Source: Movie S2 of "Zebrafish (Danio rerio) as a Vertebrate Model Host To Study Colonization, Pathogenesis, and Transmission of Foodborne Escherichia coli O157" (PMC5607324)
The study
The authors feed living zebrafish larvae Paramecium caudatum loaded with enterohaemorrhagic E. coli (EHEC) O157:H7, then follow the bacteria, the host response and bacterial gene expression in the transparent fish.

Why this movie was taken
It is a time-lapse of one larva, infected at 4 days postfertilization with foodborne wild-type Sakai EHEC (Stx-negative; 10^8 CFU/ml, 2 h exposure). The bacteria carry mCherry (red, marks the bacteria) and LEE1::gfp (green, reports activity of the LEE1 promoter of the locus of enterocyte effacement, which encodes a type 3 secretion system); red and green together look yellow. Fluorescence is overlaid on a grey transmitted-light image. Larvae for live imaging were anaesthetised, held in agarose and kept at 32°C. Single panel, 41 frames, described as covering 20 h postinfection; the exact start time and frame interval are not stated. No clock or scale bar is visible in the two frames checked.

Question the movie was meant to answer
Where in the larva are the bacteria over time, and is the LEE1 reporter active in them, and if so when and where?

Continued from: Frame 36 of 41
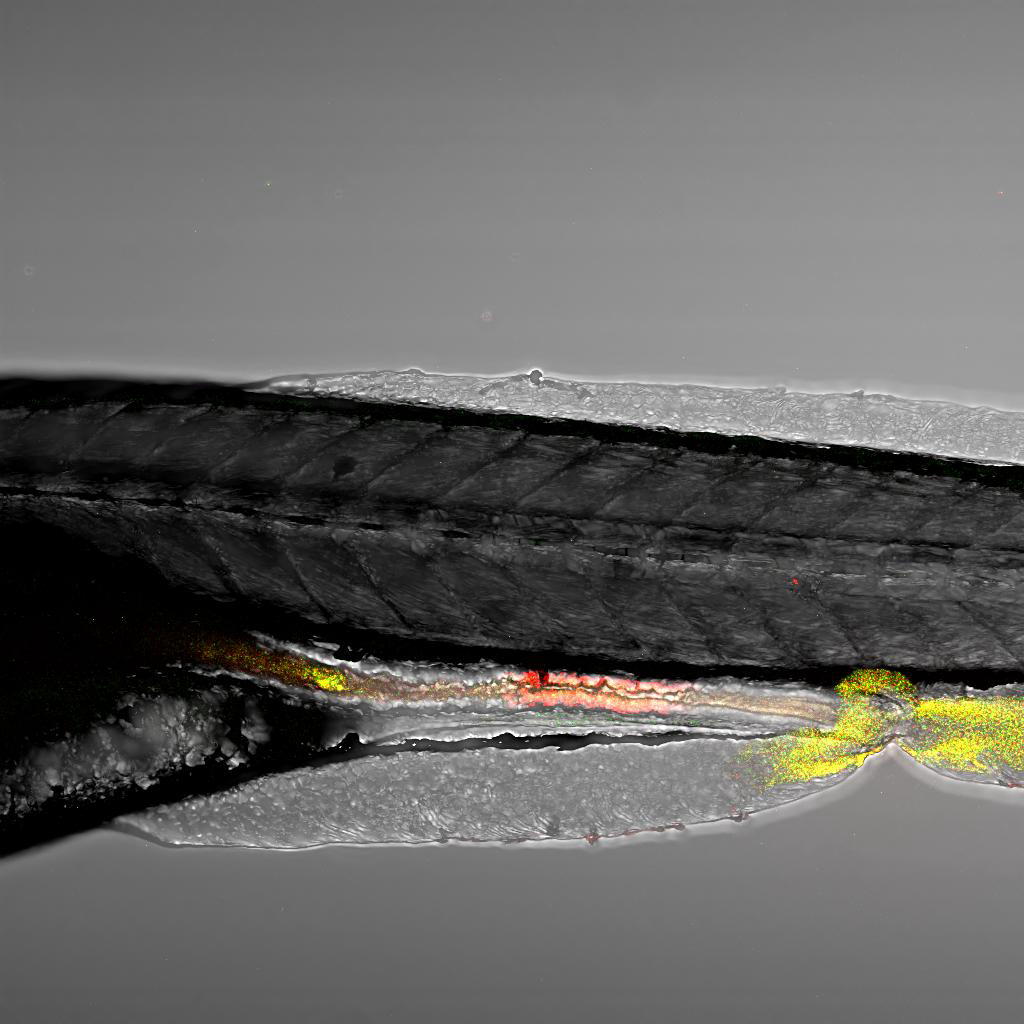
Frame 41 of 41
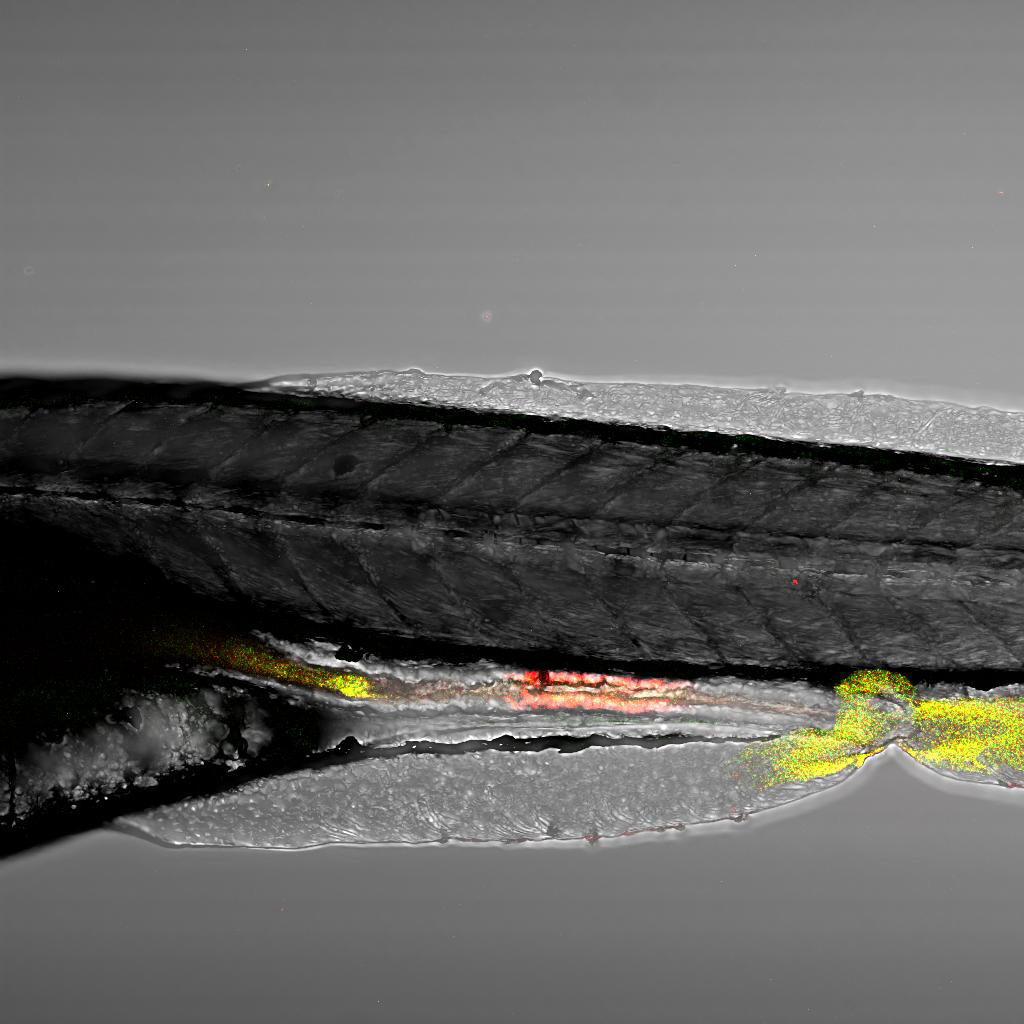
The larva's gut remains quiet to the end: no filling or purge is visible, and the hindgut strand fluctuates and is faintest in the last frame, so little material is passing the mCherry-rich segment. The GFP-rich clump advances about a third of a muscle segment, mostly in one late step, and enlarges by roughly a quarter, as expected for a cohesive luminal mass under weak propulsion that gathers or grows bacteria. The trail behind it shifts from mCherry-dominated toward GFP, which could mean more LEE1 activity there, but mixing or replacement of bacteria would look the same.

The deposit outside the vent now levels off. Its last rise came without a purge, so growth or fluorophore maturation probably added to what defecation delivered. Few of its pixels are saturated, so the plateau may mean that growth has stopped or that little more is arriving.

The mCherry-rich borders outlast every clearance, supporting wall association. Enterocyte uptake is still my preferred guess, because the bands fill the epithelial layer, but EHEC colonising this zone with low LEE1 activity, as reported in other larvae (PMC13248669), remains open. Overall, this larva shows mid-intestinal persistence alongside repeated shedding. LEE1 reporter marks bacteria in the lumen and outside, but stable GFP cannot date its induction. The trunk speck never spreads, leaving no good evidence of invasion.

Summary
The larva's gut works as a muscular tube that moves foodborne EHEC tailward and intermittently expels them. mCherry marks bacterial material and GFP reports accumulated LEE1 expression. Times assume 41 evenly spaced frames over 20 h, about 30 min each.

At the start, signal lies within the gut: a double-positive mid-intestinal strand, an mCherry-rich segment farther back and weak signal near the vent. Hindgut signal builds slowly, then double-positive contents abruptly fill it at frame 10 (about 4.5 h), probably delivered from farther forward. Between frames 16 and 17 (7.5–8 h) the distended hindgut collapses in one step and bacteria appear around the vent, as expected for defecation. Filling and emptying recur until about frame 31 (15 h), then the gut quietens. The deposit behind the vent keeps brightening until about frame 37 (18 h), later than the last clear purge, so growth or fluorophore maturation there is likely as well as shedding.

The mCherry-rich segment outlasts every purge, so its signal is probably wall-associated. A compact GFP-rich clump appears in the mid-intestine by frame 30 and moves tailward, quickly at first and then slowly, with one brief slip back. Bacteria therefore persist in the mid-intestine despite repeated shedding.

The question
The movie answers this partly. Location is fairly clear: bacterial signal occupies the mid-intestine throughout (frames 1–41), the hindgut intermittently (full in frames 10–16, nearly empty in frame 31) and the area outside the vent as specks at frame 16 and a deposit from frame 17 onward. The bulb is largely hidden, and no invasion is established.

LEE1 reporter is present in mid-intestinal bacteria from frame 1, in hindgut contents faintly from the first frames and clearly by frame 7, in shed material from frame 17 and strongly in the clump from frame 30. It is weak relative to mCherry in the wall-associated segment. In the mid-intestine GFP rises relative to mCherry over the first 3–4 h, the clearest hint of induction in view, though turnover of bacteria could do the same. A similar pattern, with LEE1 reporter in the foregut, rectal region and faeces but low in a colonised midgut zone, was seen in other larvae (PMC13248669). Persistent GFP hides when and where LEE1 switched on, and one larva without a promoterless control cannot exclude autofluorescence in faint areas.

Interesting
The mCherry-rich segment keeps a sharp front border while contents pass through it, is brightest at that front, and its two bands fill most of the epithelial thickness when the lumen shows between them. Lysosome-rich enterocytes, known to take up mCherry most strongly at the front of their zone (PMC11906160), may be absorbing bacterial protein, with acid dimming GFP. Adherent, LEE1-low bacteria, as the similar EHEC study concluded (PMC13248669), are the alternative. I lean moderately toward uptake. Lysosomal dye, an acid-tolerant green reporter and larvae lacking the uptake receptor cubilin would test this.

The GFP-rich clump travels as a unit (frames 30–41) and enlarges late. It could be a mucus-bound aggregate that slows washout and concentrates bacteria expressing LEE1. I am fairly confident that it moves in the lumen, but unsure about induction. High-resolution imaging with mucus staining and a short-lived GFP reporter would separate induction from gathering.

Shed bacteria stay GFP-bright for roughly 12 h (frames 17–41), and their signal grows after the last clear purge. They may leave the host already equipped with secretion machinery, perhaps priming infection of the next one, or merely retain stable GFP; if they are multiplying, the reporter must be renewed to stay this bright per cell. My confidence in priming is low. Viability plating, LEE1 transcript and secretion-protein assays, and transfer to new hosts alongside LEE mutants would test it.

